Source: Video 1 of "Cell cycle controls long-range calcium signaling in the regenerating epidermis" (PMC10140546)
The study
The authors film the skin of living, anaesthetised adult mice by two-photon microscopy and use image analysis and machine learning to study calcium signalling in the basal stem cell layer of the epidermis, how it is regulated and what it does.

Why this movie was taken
It is part of the basic description of the basal layer in unwounded, untreated ear skin. Genotype: K14-Cre; R26-CAG-LSL-GCaMP6s; K14-H2B-mCherry. Green is the calcium sensor GCaMP6s, expressed in all epidermal cells (brighter when cytosolic calcium is higher); magenta is H2B-mCherry, marking the nucleus of each basal cell. It is a single panel. The labels HF mark hair follicles, seen in transverse view through the infundibulum. Frames were taken every 2 s for 30 min, and the printed clock runs from 00:00 to 29:58 minutes; playback is stated as 80 times real time. The file contains repeated frames, so use the clock for timing. Scale bar 25 µm.

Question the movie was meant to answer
Does calcium change over time in basal cells of undisturbed skin, and if so, in which cells, for how long, and with what arrangement in space and time?

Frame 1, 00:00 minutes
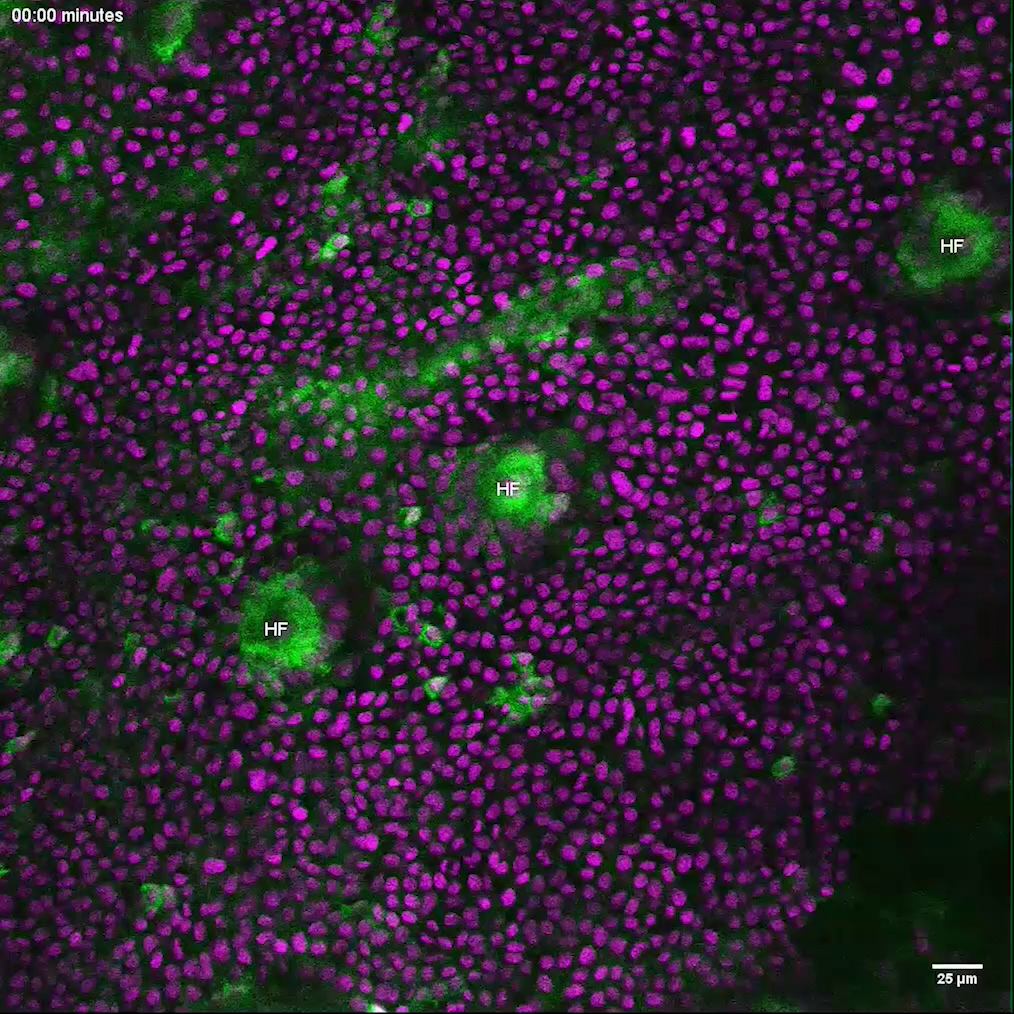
The basal layer of the epidermis is a single sheet of stem cells resting on the basement membrane, where cells divide or leave upward to renew the barrier above. Here it is seen face-on as closely packed H2B-mCherry nuclei, interrupted where hair follicle infundibula pass through. Keratinocytes can raise cytosolic calcium by releasing it from the endoplasmic reticulum, often through IP3 receptors, or by letting it in across the plasma membrane. In other epithelia, gap junctions or released ATP can carry such a rise to neighbours. GCaMP6s will show whether this happens in unwounded skin, and whether cells act alone or together.

At this moment most basal cells sit at low calcium, with dim GCaMP6s around their nuclei. A scattered minority is bright, some as rims of cytosol around a nucleus, including single cells and a small cluster below and between the two more central follicles. Neighbours differ sharply, so calcium is probably being set cell by cell or in small groups. The follicle walls and the diffuse band above them are also bright, but that may reflect suprabasal cells entering the optical plane where the sheet undulates. One frame cannot separate a brief spike from sustained high calcium.

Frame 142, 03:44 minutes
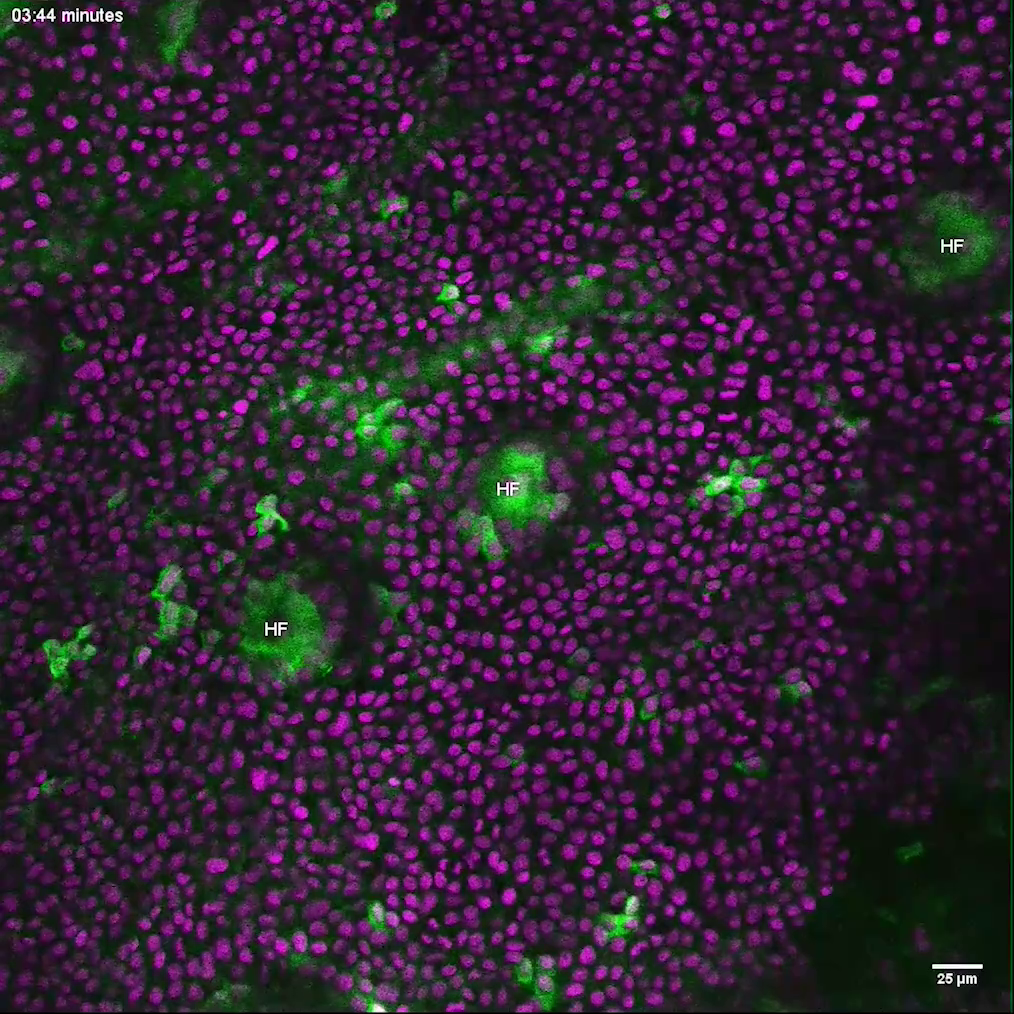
Basal cells are switching cytosolic calcium on and off within minutes, while their H2B-mCherry nuclei stay in place, so the changing GCaMP6s pattern reflects signalling rather than cell movement. The cluster below and between the central follicles had returned to low calcium by 00:38.

Recruitment of neighbours can be very fast. To the right of the middle follicle, one cell was bright alone at 01:16, and by 01:20 roughly ten touching cells had joined it. The patch, about 45 µm across, then grew little, and its first cell and some neighbours are still bright now. A lone starter followed within about 4 s by its neighbours suggests strong local coupling, perhaps IP3 or calcium passing through gap junctions, or released ATP, although a shared trigger is not excluded. Left of the lower follicle, activity has continued since about 00:25 with changing members, probably because adjacent cells take turns.

Follicle cells signal too: the wall of the lower follicle flared from about 01:04 and had dimmed by 01:52, though some of that light may be suprabasal. Most basal cells remain quiet, with only about 1-3% lit at any moment and no sheet-wide wave.

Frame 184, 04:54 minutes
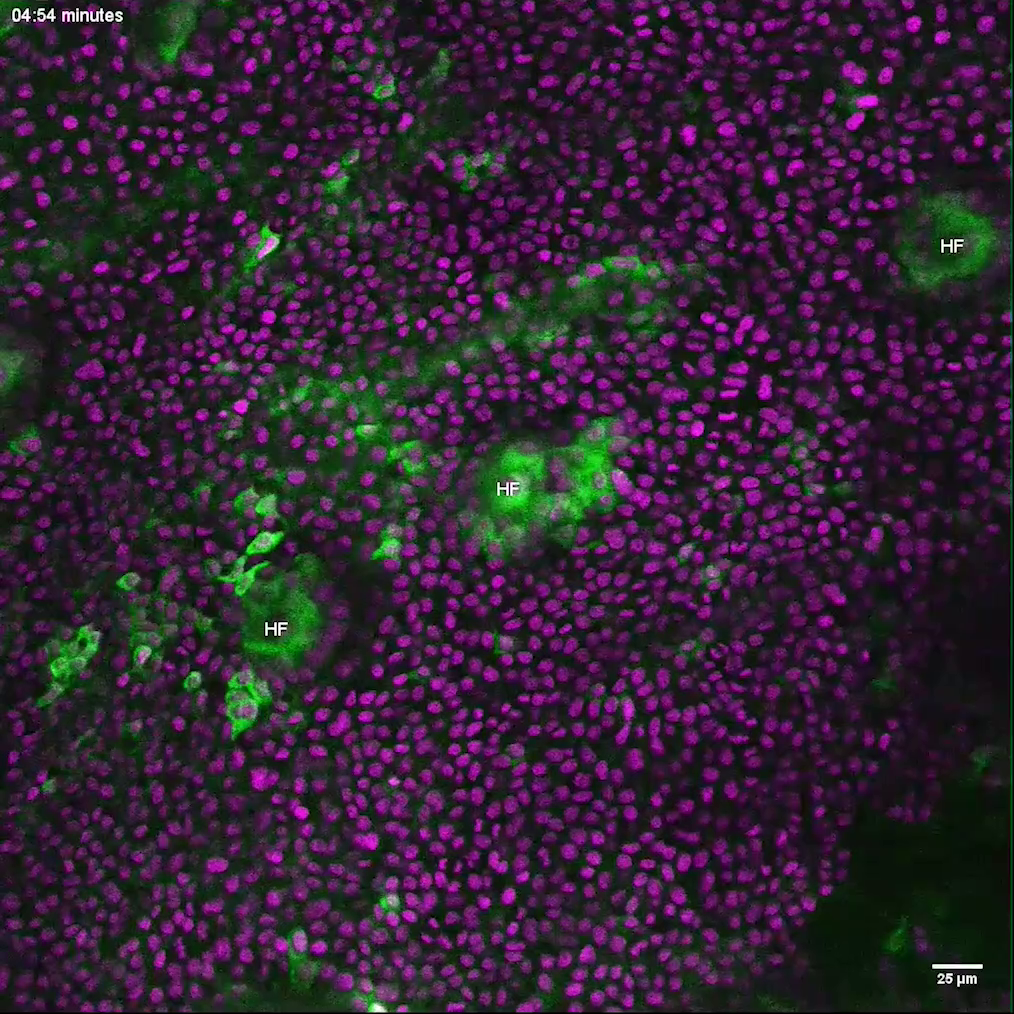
Basal cells are passing calcium activity between neighbourhoods, and neighbours join on two timescales. On the right flank of the middle follicle, a contiguous group of about ten cells was still quiet at 04:44 and bright together by 04:48, with part of the follicle's lower wall, so the rise spread through them, or reached them from a shared trigger, within about 4 s. Gap-junction passage of IP3 or calcium, or a burst of released ATP, could probably be that fast. Above the lower follicle, recruitment is slower: one or two adjacent cells stayed lit for tens of seconds, then by 04:54 cells on both sides of them joined, some reaching the follicle edge.

Signals also end at different times. The patch right of the middle follicle, which had risen within seconds, was nearly quiet only by about 04:10, after almost three minutes, whereas the cluster far left of the lower follicle persists.

The diffuse band is active as well: cells at its far end flared within seconds at about 04:30 and have been fading since.

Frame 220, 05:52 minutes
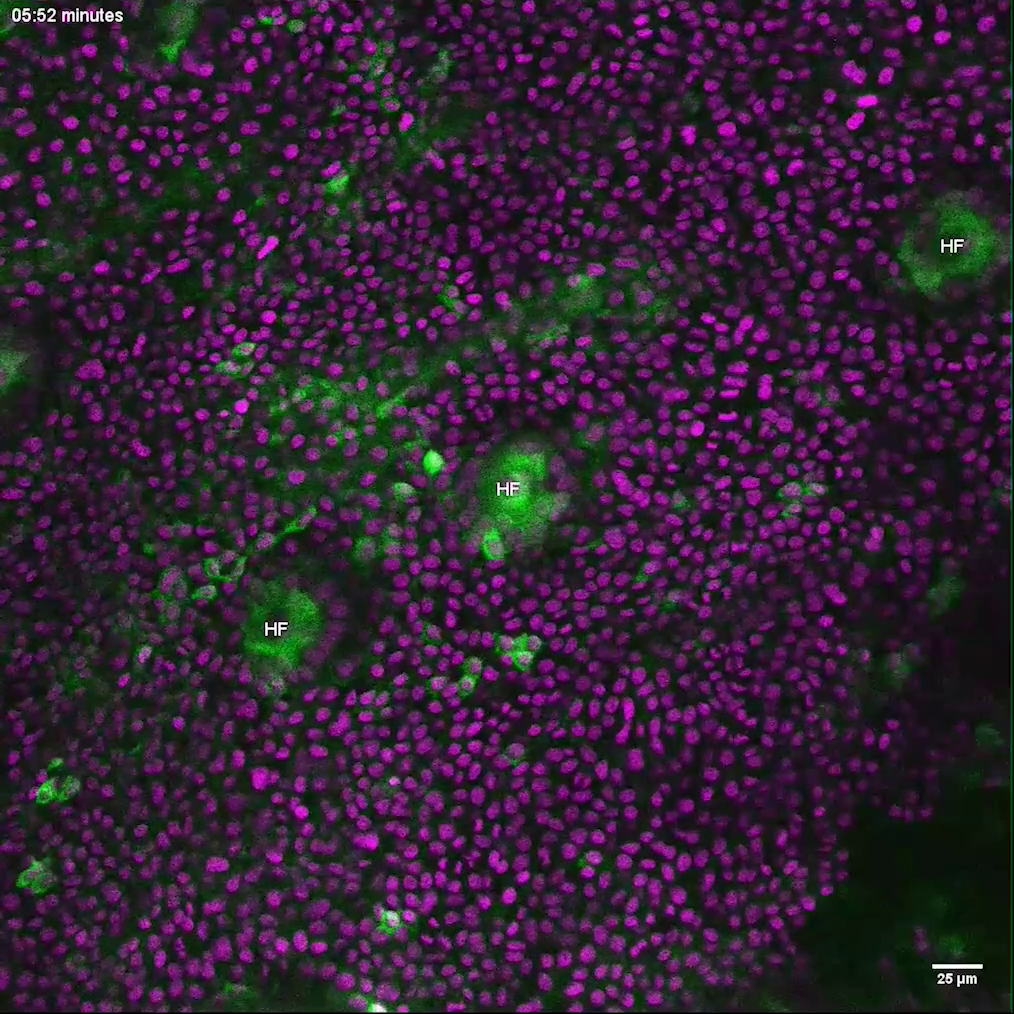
Basal cells keep handing activity on: each group's calcium rise ends while others a few cell widths away begin, so the tissue's activity continues although its members change. The group on the middle follicle's right flank lost cells progressively and was mostly dark by about 05:35, so its near-simultaneous onset was followed by uneven recovery, probably because each cell clears calcium with its own pumps.

Below and right of the lower follicle, a new cluster appeared at about 05:00, peaked within seconds and shrank by 05:20. Cells about 50 µm away then lit from 05:10, and a small group about 70 µm away brightened from 05:25. That order looks like outward relay, but the farthest site had already flared at 04:41-04:54, before the cluster existed. Independent triggering, or repeated firing of excitable spots, is therefore at least as likely.

One compact cell left of the middle follicle switched on by 05:20 and stayed bright to 05:52 without recruiting a comparable group, so high calcium alone does not guarantee spread. The long-lived far-left cluster has finally gone quiet, while small groups below it are active.

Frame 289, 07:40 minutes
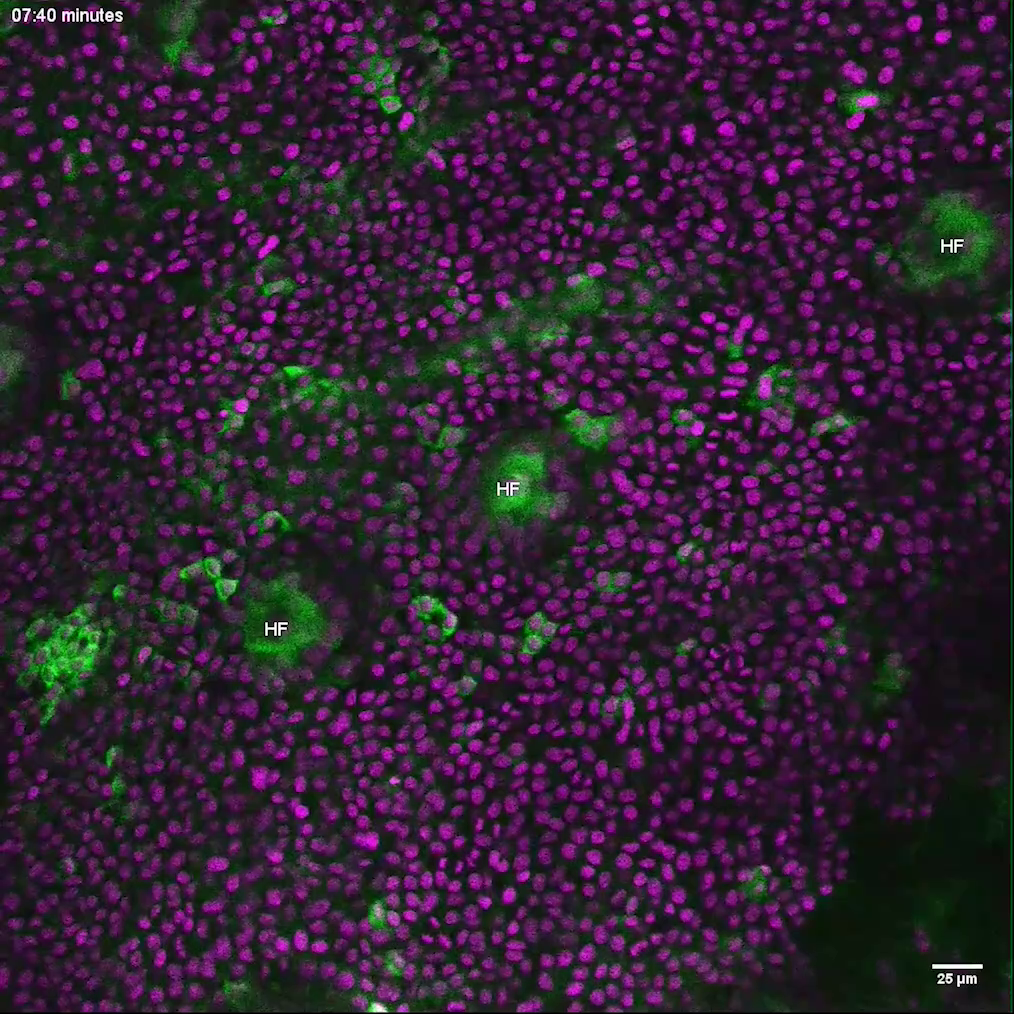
Basal cells far left of the lower follicle are now sharing the largest contiguous calcium rise of the open sheet so far, and this time its growth can be followed. The area was nearly quiet at 06:46. A pair of cells lit at 06:58, a few touching cells were bright at 07:02, most of the patch had joined by 07:20, and by 07:40 it was a dense network of bright cytosol spanning about 50 µm, probably 20 or more cells. Enlargement from a small focus at roughly 0.7 µm/s favours relay over one simultaneous trigger, with IP3 or calcium probably passing through gap junctions, or ATP being released. Growth stopped after about 07:27, so the relay seems to be running out locally rather than sweeping the sheet.

Other cells follow a different course. The compact cell left of the middle follicle faded by 06:46 without ever recruiting a group, and a small spot near the upper right follicle has stayed lit since about 06:40, also without spreading. Right of the middle follicle, two or three cells were bright at 07:20. By 07:24 a separate patch of ten or more cells about 45 µm away, quiet just before, had lit all at once across roughly 40 µm, and it is now fading. Such an onset needs very fast coupling or a shared trigger, not the slow relay of the far-left group.

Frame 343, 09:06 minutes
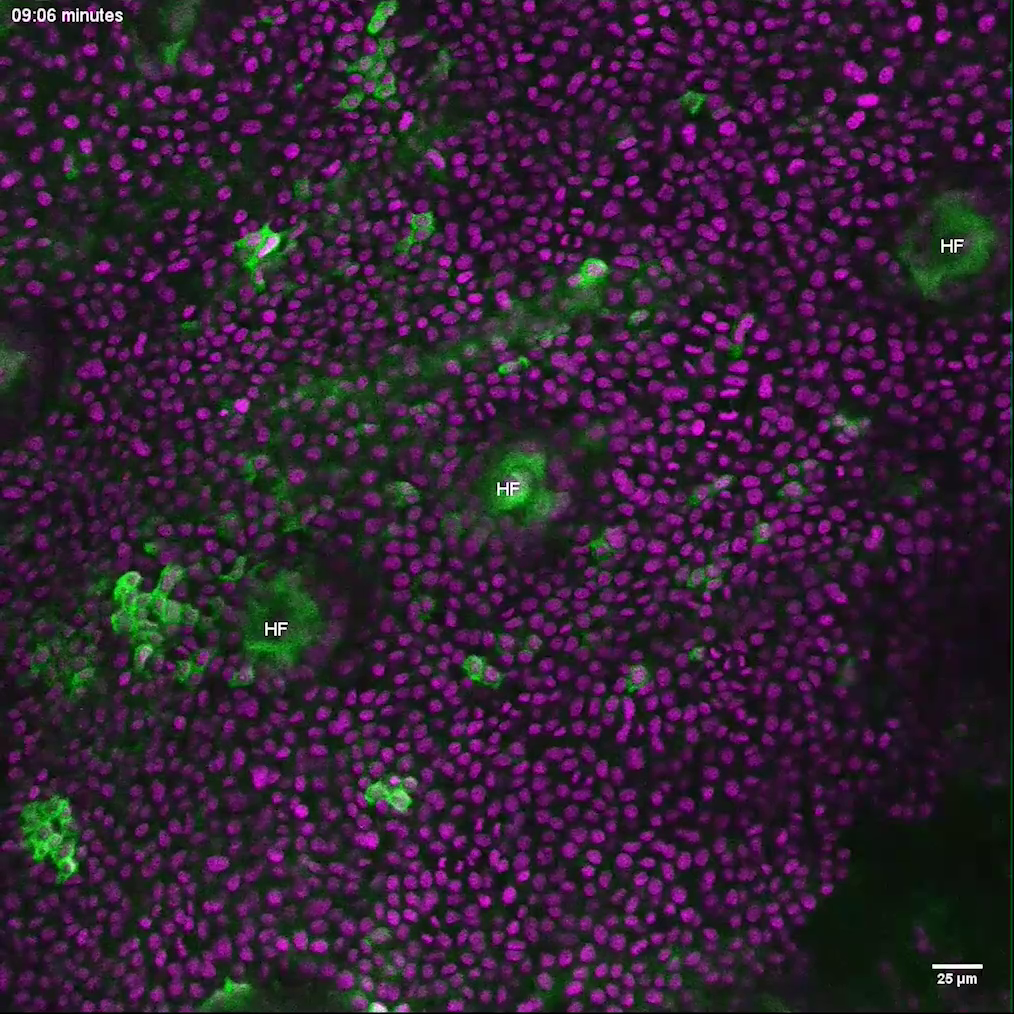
Basal cells left of the lower follicle keep activity going by turnover. The far-left patch held high calcium for well over a minute, faded from about 08:38, and is now mostly dim apart from a few cells at its lower edge. Its shutdown took longer than its rise, and was patchy, which fits each cell pumping calcium out on its own schedule.

As it faded, cells between it and the follicle joined piecemeal from 08:08 and now form a contiguous group. Proximity suggests handover, probably through gap junctions or released ATP. But the cells lit singly and scattered before merging, so no clean wavefront shows.

About 90 µm below the old patch, a separate cluster behaved differently: two touching cells lit at about 08:15, their neighbours joined together between 08:18 and 08:22, and the compact group then grew only slightly by 08:38 and persists. A starter pair followed by near-simultaneous neighbours again points to fast local coupling. What set off the pair is not visible; a distant relay or an independent trigger is possible.

Elsewhere, a few cells in the upper left have stayed bright since about 08:00 without recruiting a large group, so sustained calcium does not reliably spread.

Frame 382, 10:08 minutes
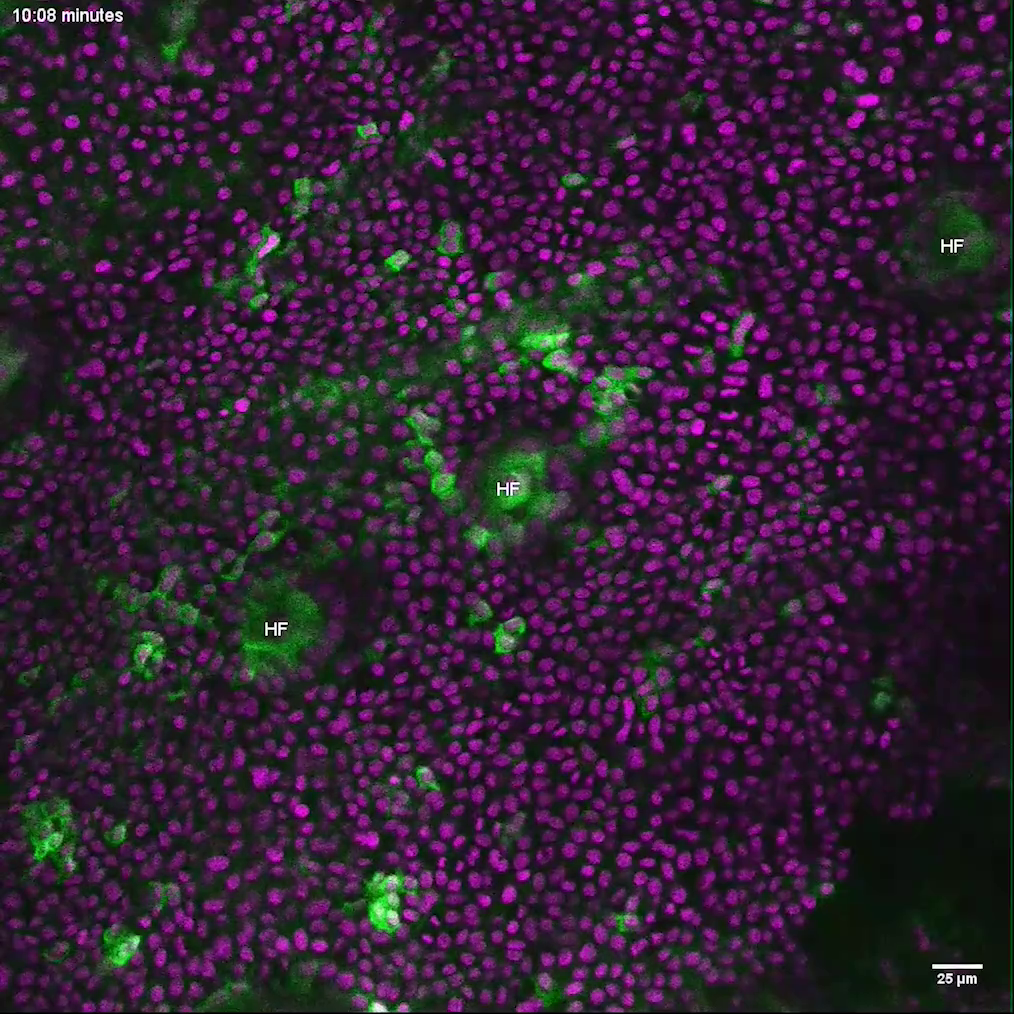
Basal cells around the middle follicle have become the most active neighbourhood. Cells above it flared modestly at 09:16, then formed a dense group by 09:58. By 10:08 that group had shrunk as cells on the follicle's upper right flank lit, an order that suggests handover along the sheet. On the left flank, one cell bright by 09:38 was followed by touching neighbours, making a short chain by 10:08. This stepwise recruitment fits local coupling, probably through gap junctions or ATP. The flanks could also have been triggered separately, and some signal above the follicle may come from suprabasal cells.

The group left of the lower follicle has broken up cell by cell. The compact cluster far below it has lost only some members after more than 100 s. Another compact cluster, near the bottom, began by 09:28, grew by 09:38 and then held its size. An elongated cell above the lower follicle peaked near 09:48 and dimmed within about 10 s, so durations differ widely between cells.

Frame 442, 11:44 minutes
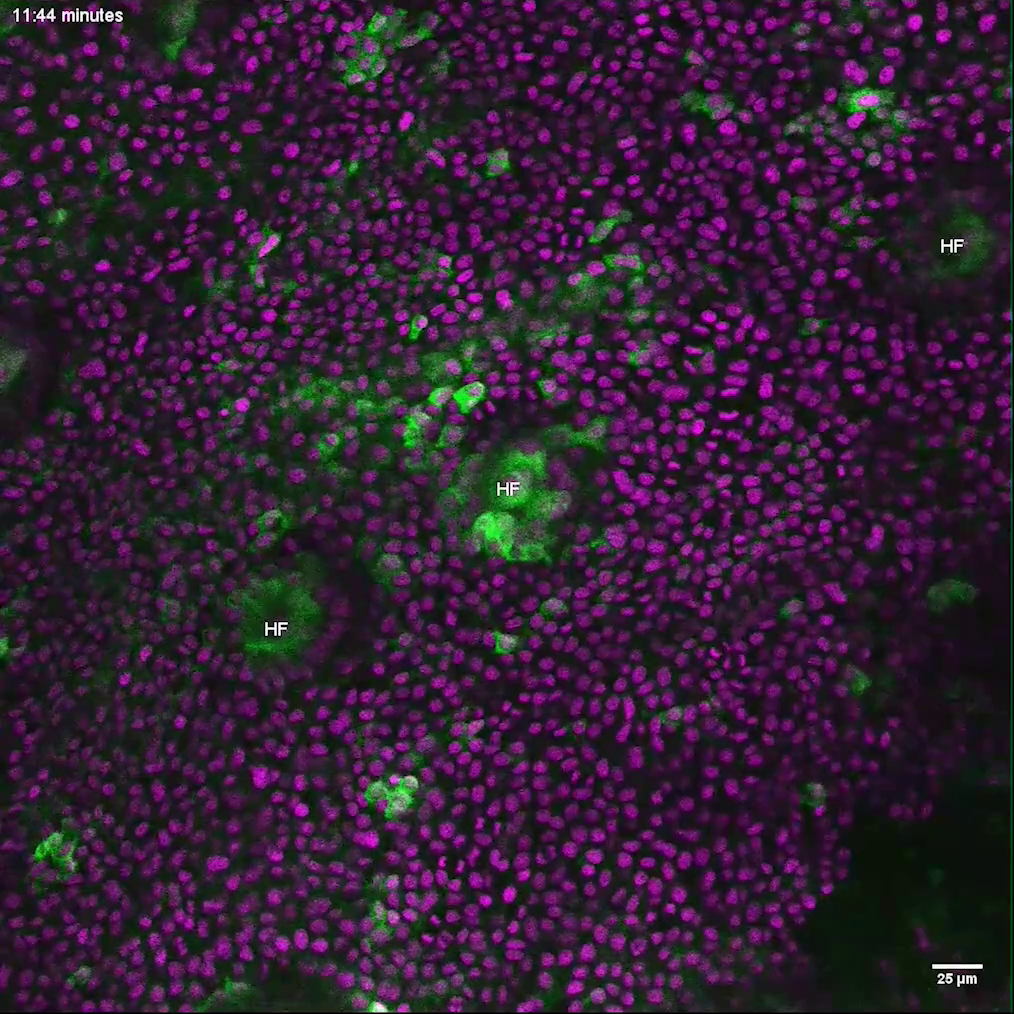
Basal cells around the middle follicle are firing repeatedly in the same neighbourhood. On the follicle's lower-left wall, a tight group flared by 10:26, weakened after 10:40 and is bright again at 11:44. Such return suggests that stores refill, or IP3 receptors recover, within about a minute, though different cells may be taking part.

The left-flank chain broke up, yet cells beside it formed a new group by 11:30. A cell next to that group had been bright since 10:40, so it may have recruited them, but only after most of a minute.

Activity is also moving around the sheet. Cells left of the lower follicle went quiet by 11:30, while groups near the top edge and upper right follicle grew after 11:12. The compact bottom cluster faded at about 11:00, lit again from about 11:33 and is dimming now. A patch about 50 µm above it, active earlier between about 08:20 and 10:10, re-fired within roughly 6 s of it and is still bright. Both sites can therefore respond again after a pause of about half a minute to a minute and a half, and their near-coincidence could reflect a shared trigger or chance. The far lower-left cluster, though smaller, has lasted over three minutes.

